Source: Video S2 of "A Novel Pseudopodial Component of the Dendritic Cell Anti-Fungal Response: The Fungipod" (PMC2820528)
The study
The authors expose human monocyte-derived immature dendritic cells to yeast cell-wall particles (zymosan, killed, about 5 µm across) or to yeasts, and use light and electron microscopy to study how the cell surface responds to particles bound to it.

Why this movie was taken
It is part of the basic description of how a living dendritic cell behaves around attached zymosan over time. One field in transmitted-light DIC, with no fluorescent marker: grey levels show optical relief, not a specific molecule. No inhibitor or blocking reagent is mentioned. The red asterisk marks a zymosan particle of interest; green and blue arrowheads, added by the authors, mark places to look at on the cell. The printed clock is in minutes and starts at 0; its zero is set by an event the authors were following, not necessarily by the addition of zymosan. Playback is 250x faster than real time; the frame interval is not stated. Scale bar 10 µm.

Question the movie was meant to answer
Does the cell surface near the attached particle change over time, and if so, how do its shape, size and position change?

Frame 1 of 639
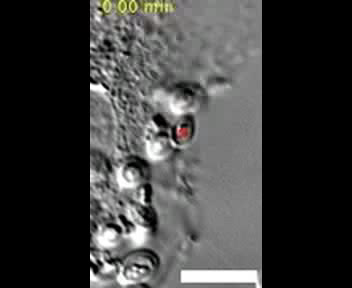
A human immature dendritic cell, a sentinel that samples its surroundings, is meeting killed yeast-wall particles. Zymosan exposes β-glucan and mannan, and in other work dendritic cells bind these through C-type lectins such as Dectin-1 and mannose-binding receptors. Receptor clustering can signal to actin, which pushes membrane around the particle into a phagocytic cup. The cell also extends and retracts thin actin-rich lamellae as it explores. The experiment asks whether the surface beside a bound particle stays ordinary membrane, forms a cup, or remodels in some other way.

At time zero the cell already carries many particles. Its thick, granular body is packed with organelles and vesicles, and the smooth rounded area within it is probably the nucleus. Refractile particles of roughly 3–5 µm crowd its margin, while a thin, nearly organelle-free lamella spreads several micrometres beyond the lower group, ending in small ruffles or folds. The marked particle sits at the periphery, on the outer side of a small cluster and next to open medium. No distinct protrusion is evident at its contact, though DIC cannot resolve a shallow cup, and one frame cannot separate bound from engulfed particles. Actin and receptors are unlabelled, so their roles must be inferred.

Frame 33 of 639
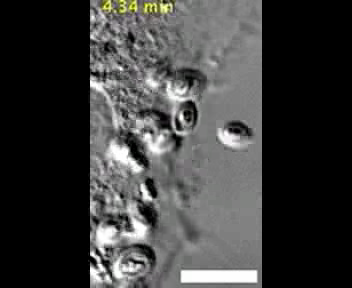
The dendritic cell keeps the marked zymosan at its margin and shows no clear engulfment in these first four minutes. The particle shifts about 2 µm along the margin, and its upper neighbour moves the same way. This suggests that the underlying membrane or cortex is carrying them, perhaps by actin-driven movement, although passive tugging within the cluster is possible. It remains beside open medium without a distinct protrusion; its sharper outline could simply reflect tilt or focus.

The lamella remodels faster. The short ruffle beside the upper particle fades, while a long, thin ridge appears along the upper margin by 1.67 min and then weakens, consistent with local folding and flattening of a thin sheet. Below the cluster, small folds blur but the longer oblique fold persists.

Loose zymosan drifts past without being visibly captured, some of it overlapping the cell in projection, perhaps above it. The marked particle's continued residence therefore supports stable attachment, but not internalization.

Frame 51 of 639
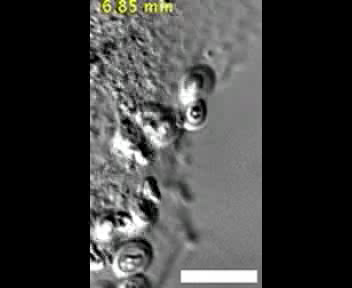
The dendritic cell's margin carries the marked zymosan and its upper neighbour about 1 µm farther outward, still without visible engulfment. The deeper particle beside them hardly moves, so a gap opens between them. That makes bulk drift of the whole cell unlikely and points to local movement of the membrane or cortex, probably through lamellar extension. The gap does not stay empty: by about 6 min uneven relief links the cell to the particle's inner side, and a faint arc lies there by 6.85 min. This may be the first membrane raised or stretched at the contact, although the deeper particle's edge could add to it; no cup is resolved. The marked particle's profile becomes rounder, which fits a change in tilt or height.

The lamella below the cluster raises a new short fold: a small spot of relief at 6.01 min becomes a thick ridge about 2 µm long by 6.68 min, just above the persistent oblique fold. Such quick local buckling resembles actin-driven ruffling, but it arises several micrometres from the marked particle, so it need not be a response to it. A small refractile body at the lower margin turns while staying in place, suggesting a flexible attachment.

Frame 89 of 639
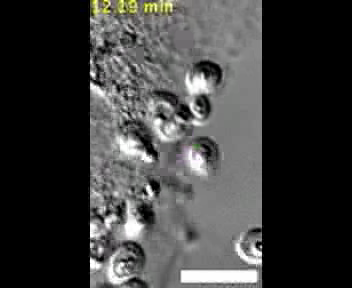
The dendritic cell turns the faint relief beside the marked zymosan into a definite small body, the first clear protrusion at this contact. The arc on the particle's cell-facing side sharpens from about 7 min and by 8.85 min is a compact body about 1.5–2 µm wide, where the authors place their green arrowhead; it is still there at 12.19 min. That persistence sets it apart from the brief lamellar ruffles. It could be a short membrane protrusion or fold built by actin polymerization downstream of receptor engagement, but overlapping relief from the deeper particle is still possible. The marked particle is not visibly enclosed.

The deeper particle, marked particle and nearby granular cytoplasm all shift roughly 1 µm or less outward together, while the lamellar folds below hardly move. The cell body is therefore probably creeping over its lamella, and the earlier widening gap has stopped growing. Another zymosan particle lies beside the lamella at 12.19 min; attachment cannot yet be told from passing drift.

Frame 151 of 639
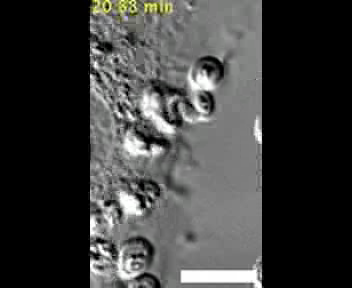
The dendritic cell is remodelling its surface behind the marked zymosan much more strongly, which favours a real protrusion over overlapping relief from the deeper particle. The deeper particle's round profile at 13.53 min gives way to an arched body by 15.03 min. That body pulls into a compact mass at 16.70 min, reaches the marked particle again by 17.80 min, and by 20.88 min is a set of curved folds about 3 µm across. Meanwhile the marked particle shifts well under 1 µm and keeps its outline.

Repeated extension and retraction fits actin assembly and turnover beneath bound receptors, perhaps through Dectin-1 or mannose-binding lectins, though a tilting deeper particle may contribute. The folds lie on the cell-facing side, with no visible membrane around the outer face, so this is not evident engulfment.

The unattached zymosan near the lamella leaves, so it was passing. Farther down the margin, a bound particle moves inward after 19.87 min to join the small refractile body, while the lower lamellar fold has shrunk to a spot.

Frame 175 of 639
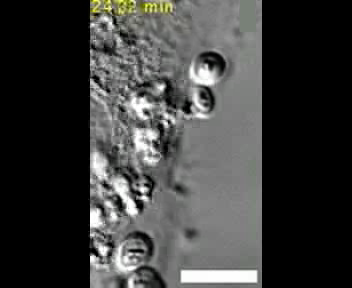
The dendritic cell is drawing down most of the folded surface behind the marked zymosan, leaving a small piece at the contact. The curved folds are still broad through 21.88 min, narrow to a slim arch by 22.55 min, and by about 24.3 min are a compact body roughly 1 µm wide on the particle's cell-facing side. The particle keeps its outline and shows no clear movement toward the cell body, so this retraction has not pulled it in. Loss of actin support, or membrane flowing back into the cell surface, could explain this; tilting out of focus is also possible.

Deeper in the margin, the next refractile cluster turns from oblique to nearly parallel with the cell edge, mostly after 21.88 min, suggesting that cortex or nearby cytoplasm is moving it. The lamella beside it changes too: its side folds fade, a straighter ridge appears by 23.58 min, and the oblique fold shortens. That fits flattening or tension in the sheet. Another loose zymosan passes without attaching.

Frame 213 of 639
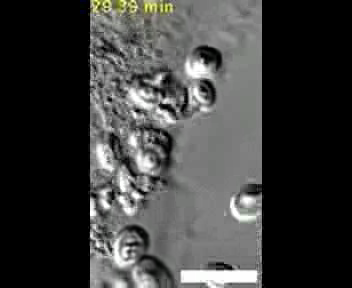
The dendritic cell is rebuilding its surface behind the marked zymosan, so the earlier retraction was only one phase of a cycle. The small remnant stretches into an irregular bridge by about 26 min, then broadens after 27.7 min into an arched fold facing the particle at 29.39 min. The particle is neither enclosed nor drawn inward; its slight shift is shared by distant particles, suggesting field drift.

A stronger burst appears at the next particle cluster down the margin. By about 26 min a rounded body bulges roughly 2–3 µm outward; it draws back by 27.7 min, leaving nested curved folds around a rounded core. Fast extension and slower rearrangement suggest actin-driven ruffling, probably prompted locally by bound particles, though a zymosan particle rolling or coming into focus could contribute. The two sites change differently, favouring local control. The small lamellar folds fade, consistent with flattening, while loose zymosan enters without visible capture.

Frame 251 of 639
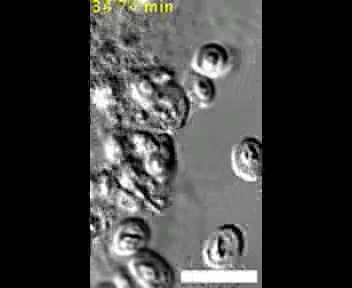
The dendritic cell goes through another cycle of retraction and rebuilding behind the marked zymosan, ending with its broadest, smoothest protrusion there so far. The arched fold curls into a small rounded body at 30.26 min, narrows to a tapered projection reaching the particle by about 31 min, then spreads again. By about 34.7 min it is a dome with a sharp, continuous edge roughly 6–7 µm long, extending past the particle on one side. This fits renewed actin assembly pushing out a sheet, although receptor signalling remains an inference. The sheet stays on the cell-facing side and the particle is neither wrapped nor pulled in. Its upper neighbour moves about 1 µm outward, perhaps by rolling.

The next cluster keeps a rounded core behind a persistent outer rim, making a particle beneath or within folded membrane more plausible than a passing ruffle. Below it, short folds lengthen into oblique ridges, most clearly by 34.7 min, so remodelling is spreading along the particle-bearing margin. Loose zymosan still passes without visible capture.

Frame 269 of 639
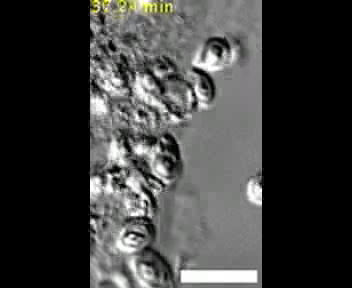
The dendritic cell keeps its broad protrusion behind the marked zymosan but reshapes it, gathering the sheet into a rounder body that presses against the particle. The dome holds its sharp outer edge until about 36 min while short folds form and vanish inside it. Its far flank then draws back, leaving a rounded, smooth-edged body about 4–5 µm across by 37.2 min, with its front roughly 1 µm farther out. Local actin assembly at the contact with disassembly at the flank could produce this, though the deeper particle rolling back into focus could add to the round outline. The marked particle now looks crescent-like, consistent with tilting or partial overlap by the sheet; wrapping is not resolved.

At the next cluster, the core moves about 1 µm outward and shows concentric relief like other zymosan, strengthening the case for a particle associated with folded membrane. The oblique ridges below shorten by about 36 min, and a curved fold takes their place, so ruffling continues there too.

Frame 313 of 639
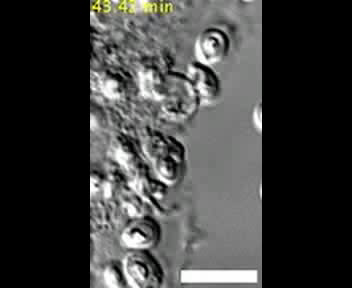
The dendritic cell keeps a protrusion pressed against the marked zymosan but continually reworks its membrane, so the contact outlasts any single shape. The rounded body opens into a smooth arch by about 39.5 min. By about 40 min its upper part is a short bridge to the particle while its lower part bulges below it. A broader sheet refills this space by about 42 min and rounds up again, about 5–6 µm long, by 43.42 min. A refractile oval just behind it holds its place throughout, which weakens the idea that a rolling particle makes these shapes and fits local actin turnover instead. The marked particle regains width and shifts less than 1 µm outward with its upper neighbour, so the earlier crescent was probably tilt or overlap, not progressive wrapping.

At the next cluster the core and rim persist, while the ridges below lengthen, shorten by about 41 min and extend again. The lamella also raises a sharper ruffle near its edge, away from bound particles, so some ruffling is probably general exploration.

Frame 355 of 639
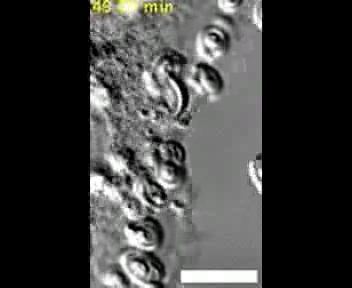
The dendritic cell condenses the rounded protrusion behind the marked zymosan into a thick, curved ridge while briefly extending a separate thin sheet beyond it. The round body flattens from about 44 min and by about 46 min is a smooth crescent roughly 5–6 µm long, its front about 1 µm farther back and a curled fold at its upper end. As that front leaves the particle, a faint second edge spans from particle to ridge by about 46.5 min, sharpens into a narrow blade at about 48.3 min, and has nearly gone by the end, leaving a small knob at the ridge's lower end. The contact has therefore not simply loosened: two parts of the surface now behave differently. Actin reorganization could make the ridge by rolling or raising the old edge, and drive the brief sheet at the particle, although tilt through focus may exaggerate its appearance. The particle stays unwrapped and moves less than 1 µm.

A loose zymosan particle comes right beside the protrusion at about 45 min and then drifts away, so proximity to active membrane does not guarantee capture.

At the next cluster the core and rim persist, but the ridges below gather into a rounded fold about 3 µm long, with a small separate fold beside it. The lamella's outer ruffle fades, as expected of transient exploratory ruffling.

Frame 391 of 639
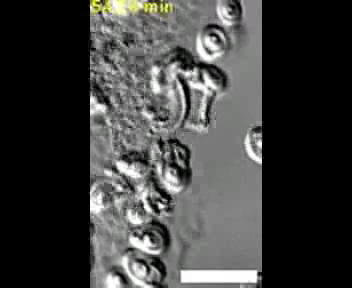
The dendritic cell re-extends the thin sheet beyond the thick ridge, making it broader and restoring wide contact with the marked zymosan without engulfing it. A faint outline spans from the particle to a small mass near the ridge's lower end by about 50.1 min, becomes patchy at about 50.9 min, then returns. By 54.3 min it bounds a smooth, squarish sheet roughly 3 µm wide and 5 µm long, with a crisp front. The curled upper fold also bridges the gap to the particle. The ridge stays behind the sheet, so it looks like a fold at the base of the protrusion. Actin assembly probably drives the re-extension, with its patchy start reflecting unstable extension or tilt through focus. The particle stays at its edge, neither wrapped nor drawn inward.

At the next cluster the core and rim persist while the rim grows more angular. The rounded fold below breaks into irregular folds, and a faint ruffle returns along the lamella by about 50.1 min. Remodelling therefore remains continuous but locally different.

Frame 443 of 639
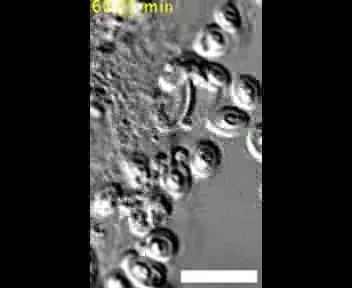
The dendritic cell lets the thin sheet beside the marked zymosan collapse and only partly rebuilds it, while the thick ridge behind it lasts. The square front loses its lower corner by about 55.5 min, leaving a slanted edge and a small knob at the ridge's lower end. A smoother edge spans from particle to knob by about 58 min, at the authors' blue arrowhead, nearly disappears by about 59 min, returns at about 60 min and is faint again by the end. Actin turnover at the sheet's edge, or its tilt through focus, could explain this; the ridge's persistence supports its being a more stable basal fold. The upper fold lengthens toward the particle, which is still neither wrapped nor drawn inward.

At the next cluster, the core persists, but the folds above it thin after about 58 min into separate small rounded pieces, consistent with partial retraction. Several loose zymosan come close to both sites, one right beside the sheet at about 60 min; none is yet clearly attached.

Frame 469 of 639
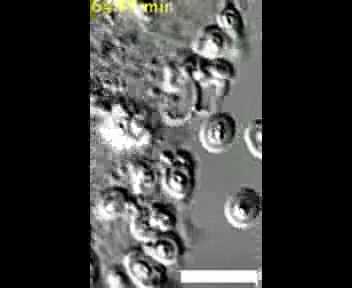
The dendritic cell rebuilds the thin sheet beside the marked zymosan, supporting repeated renewal rather than one-way collapse. Its faint edge sharpens next to the particle by about 63 min, then reaches the base of the thick ridge by about 64 min, making a tapering web about 3–4 µm across at its widest. By about 65 min its lower edge is faint again. This order suggests that actin-supported membrane near the particle strengthens first, although tilt into focus could look similar. The ridge persists, and the particle is neither wrapped nor drawn inward.

The loose zymosan particle beside the next cluster leaves it after about 62 min. It is probably the one that reaches the sheet's lower corner within the next half minute and then jiggles there, so weak tethering is possible but capture is unproven. At that cluster the small rounded folds gather against the core, consistent with membrane being drawn together. A refractile body newly overlies the cell body, probably debris or zymosan passing above.

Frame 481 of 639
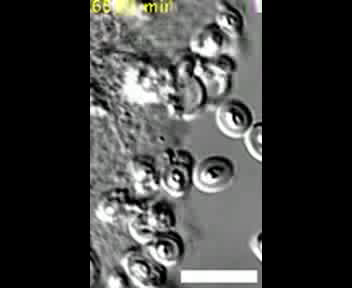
The dendritic cell bows the thick ridge behind the marked zymosan outward by somewhat under 1 µm and restores the thin sheet in front of it. From about 65 min the ridge becomes a rounder arc, its inner flank draws up into a smooth, narrower body, and the upper fold thickens into a rounded knob. The sheet's edge regains its lower part and now curves from the particle to the front of the ridge. It stays about 3 µm ahead of the ridge, so only a small part of the space between them has closed. The long-lasting ridge can therefore also move, perhaps by actin assembly at its front or by bending under tension. The particle hardly moves and remains unwrapped.

The loose zymosan at the sheet's lower corner moves nearly 3 µm away, so any tether was weak or absent. Another drifts in beside the next cluster's core, with attachment still unproven. The refractile body over the cell moves abruptly several micrometres to the base of the protrusion, faster than the surface there remodels, which supports material floating above the cell and could add to the relief seen there.

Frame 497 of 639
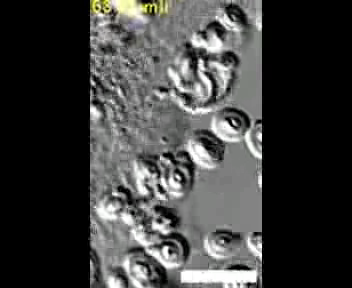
The dendritic cell retracts and then rebuilds the sheet joining the thick ridge to the marked zymosan, finishing with a broader, more continuous edge. Between about 67 and 69 min its lower border first pulls in toward the ridge and breaks into short folds. Within the last minute it becomes one smooth curve from the base of the protrusion to the particle. The ridge bends from an arc into an S and thickens, and moves slightly outward even after allowing for a small shift shared by the field. Folding and renewed actin-driven extension could do this, though tilt may sharpen the edges. The particle remains at the sheet's edge, with no wrapping resolved.

The refractile body leaves, and folds at the protrusion's base persist, so floating material did not create that relief.

At the next cluster the core and the small folds above it persist, while the folds below become more fragmented. The loose zymosan beside the core moves between the two sites, so it was not stably attached there.

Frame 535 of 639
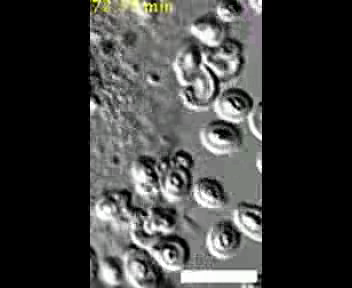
The dendritic cell withdraws the thin sheet beside the marked zymosan while the thick ridge survives as a separate lobe, so the continuous edge seen last time was only one phase of the cycle. Within about two minutes the sheet's lower border loosens from the ridge's base. By about 72–73 min the sheet has gathered toward the particle end into a lumpy, thick-edged body roughly 4–5 µm across. A rounded knob with concentric relief at its outer end is probably the marked particle, now turned more end-on, with the folded sheet on its lower side. The ridge curls into a smooth, round-ended lobe, and the ragged folds behind it resolve into a smooth oval, perhaps the refractile oval seen earlier. Loss of actin support in the sheet, with membrane folding onto itself, could explain this, though focus may sharpen the outlines. Wrapping is not resolved.

At the next cluster the core stays put while a small fold above it rounds up into a distinct knob about 2 µm wide, showing independent local remodelling. One loose zymosan drifts 2–3 µm to the ridge's lobe, and another comes near the core. The one formerly beside that core moves off; no new attachment is established.

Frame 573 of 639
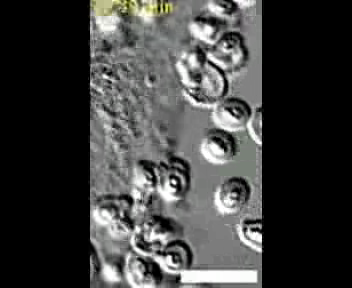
The dendritic cell expands the separate lobe behind the marked zymosan into a broad, smooth protrusion, so the withdrawal of the thin sheet did not end outward growth there. The lobe fills out by about 76 min, then its front advances again, ending roughly 1 µm farther out and about 3.5 µm wide. The cluster core below hardly moves, so field drift cannot explain this. Actin assembly beneath the lobe's front is a likely driver, though the membrane could also be unrolling. The gathered sheet turns angular, then rounds up against the marked particle, whose concentric relief stays recognizable at the upper, outer end. The sheet borders its lower side, so it may be starting to fold around the particle or may simply lie against it; one focal level cannot tell.

At the next cluster, the knob above the core flattens into nested arcs, consistent with a fold settling against the particle. The loose zymosan touching the lobe stays beside it and ends about 1.5 µm down the margin. It may be weakly tethered or merely pushed, while the one near the core drifts away.

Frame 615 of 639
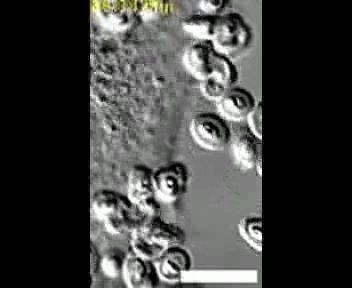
The dendritic cell partly retracts the broad protrusion behind the marked zymosan and reorganizes it into smaller parts. The smooth front narrows after about 82 min, its lower border breaks into thin folds by 83.5 min, and these round up into a knob about 3 µm across. The remaining lobe still points outward beside a rounder basal body. Uneven loss of actin support could fold the sheet this way, though the knob's particle-like relief leaves a small zymosan coming into focus possible.

Beside it, the marked particle and its gathered sheet round into one body about 5 µm across, with the particle's concentric relief inside and an outer rim along much of the margin. The rim suggests membrane folded partly around the particle, but DIC could give the same outline if the sheet merely overlaps it, so enclosure is not shown. This body moves about 2 µm away from the lower cluster and meets a wedge-shaped structure that developed at the upper neighbour's position, probably that zymosan, tilted, with membrane against it.

At the next cluster, the nested arcs lift into a slim fold at 83.5 min, then gather into a knob against the stationary core, so local ruffling continues. A loose zymosan particle wanders back and forth over a few micrometres below the lobe. A faint arch briefly lies between them, possibly a very thin sheet, but capture is unproven.

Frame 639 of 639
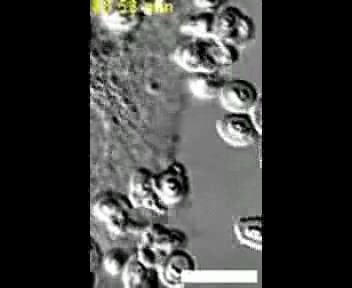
The dendritic cell lengthens the lobe behind the marked zymosan, then pulls it back and folds it, so the movie ends in mid-cycle rather than with a finished cup. The lobe's tip first extends to touch the loose zymosan below it. In about the last minute, its smooth front crumples into a compact body with a ring-like fold, and its lower tip withdraws by roughly 2 µm. The nearly stationary core at the next cluster rules out field drift. Loss of actin support at the front, with membrane curling onto itself, is a likely cause; bending of a thicker protrusion is another.

The rounded body holding the marked particle does not crumple with the lobe. It keeps its concentric relief and rim at the outer edge of the protrusion and shifts about 1 µm farther along the margin, so the particle is still carried at the surface side rather than drawn toward the cell body.

The small knob flattens into a slim fold early on, making a rigid zymosan particle less likely there. A soft body then appears below it as the loose particle there vanishes, and stays; this may be that particle, tilted and newly attached.

The core at the next cluster keeps its small fold. After nearly 89 minutes, the surface near bound particles has repeatedly protruded and retracted without demonstrable engulfment of the marked particle.

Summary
An immature dendritic cell holds bound zymosan at its margin while repeatedly extending and folding nearby membrane. In other work, C-type lectins such as Dectin-1 bind zymosan and can trigger actin-dependent uptake, while the mannose receptor's own phagocytic role is disputed (PMC2702671). Receptor-triggered actin assembly probably drives these protrusions; neither is labelled here, but the caption of the authors' Video S3 reports strong F-actin in the outer part of such zymosan-induced protrusions, which they call fungipods.

At 0 min no distinct protrusion is evident at the marked particle. Faint relief links the opening gap by about 6–7 min and becomes a definite small body by 8.9 min. This becomes folds about 3 µm across by 20.9 min, and shrinks to about 1 µm by 24.3 min. It regrows into a dome 6–7 µm long by 34.7 min. From about 46 min a thick ridge persists while a thinner sheet beyond it comes and goes. After about 72 min the sheet gathers against the particle and the ridge becomes a separate lobe, which broadens, partly retracts, lengthens and finally crumples near 88 min. The next particle cluster ruffles too, on its own schedule. No engulfment of the marked particle is demonstrated.

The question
Yes, the cell surface near the particle changes, and the movie shows this clearly. Its shape passes from small body to folds, dome, ridge with sheet, and lobe. Its size rises and falls, from about 1 to 7 µm in longest visible dimension, rather than growing steadily. It lies mainly on the particle's cell-facing side, but its front advances and withdraws, and the whole site shifts along the margin. Frames 1, 65, 89, 175, 251, 349, 391, 481, 535, 573 and 639 show this best. Thickness, hidden wrapping and cause are answered only partly or not at all: DIC shows one focal level and there is no inhibitor or particle-free control. The particle's concentric relief can probably be followed to the end, but a rim of gathered membrane lies against it after about 72 min, so partial wrapping is not excluded.

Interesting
1. The protrusion seems to have parts with different stability: the ridge lasts over 20 minutes while the sheet collapses and returns within minutes. The ridge may have denser or more crosslinked actin. Moderately confident; tilt could exaggerate the difference. Test with live actin and membrane probes in three dimensions, plus Arp2/3 or formin inhibition.

2. A long-lived outward response need not mean that uptake has failed. In human neutrophils zymosan is first pushed outward by about 1 µm and then engulfed within minutes (PMC3029235), whereas here protrusion continues for over an hour. The caption of the authors' Video S6 reports that a particle on such a protrusion was eventually phagocytosed, in a recording lasting about four hours. Confident about the contrast in time, unsure of this particle's fate. Test by following marked particles for several hours with an outside-only label that reports closure.

3. The marked particle ends about 15 µm from where it began, mostly along the margin, and between about 49 and 88 min the protrusion's distance from the next cluster's core widens by about 8 µm. The two sites also remodel out of step, suggesting local control rather than a cell-wide rhythm. Cortical flow or spreading of the margin between them could carry them apart. Confident about separation, less so about mechanism. Test by tracking membrane-bound beads and actin speckles, with and without myosin II inhibition, and by comparing β-glucan-coated, mannan-coated and inert beads.

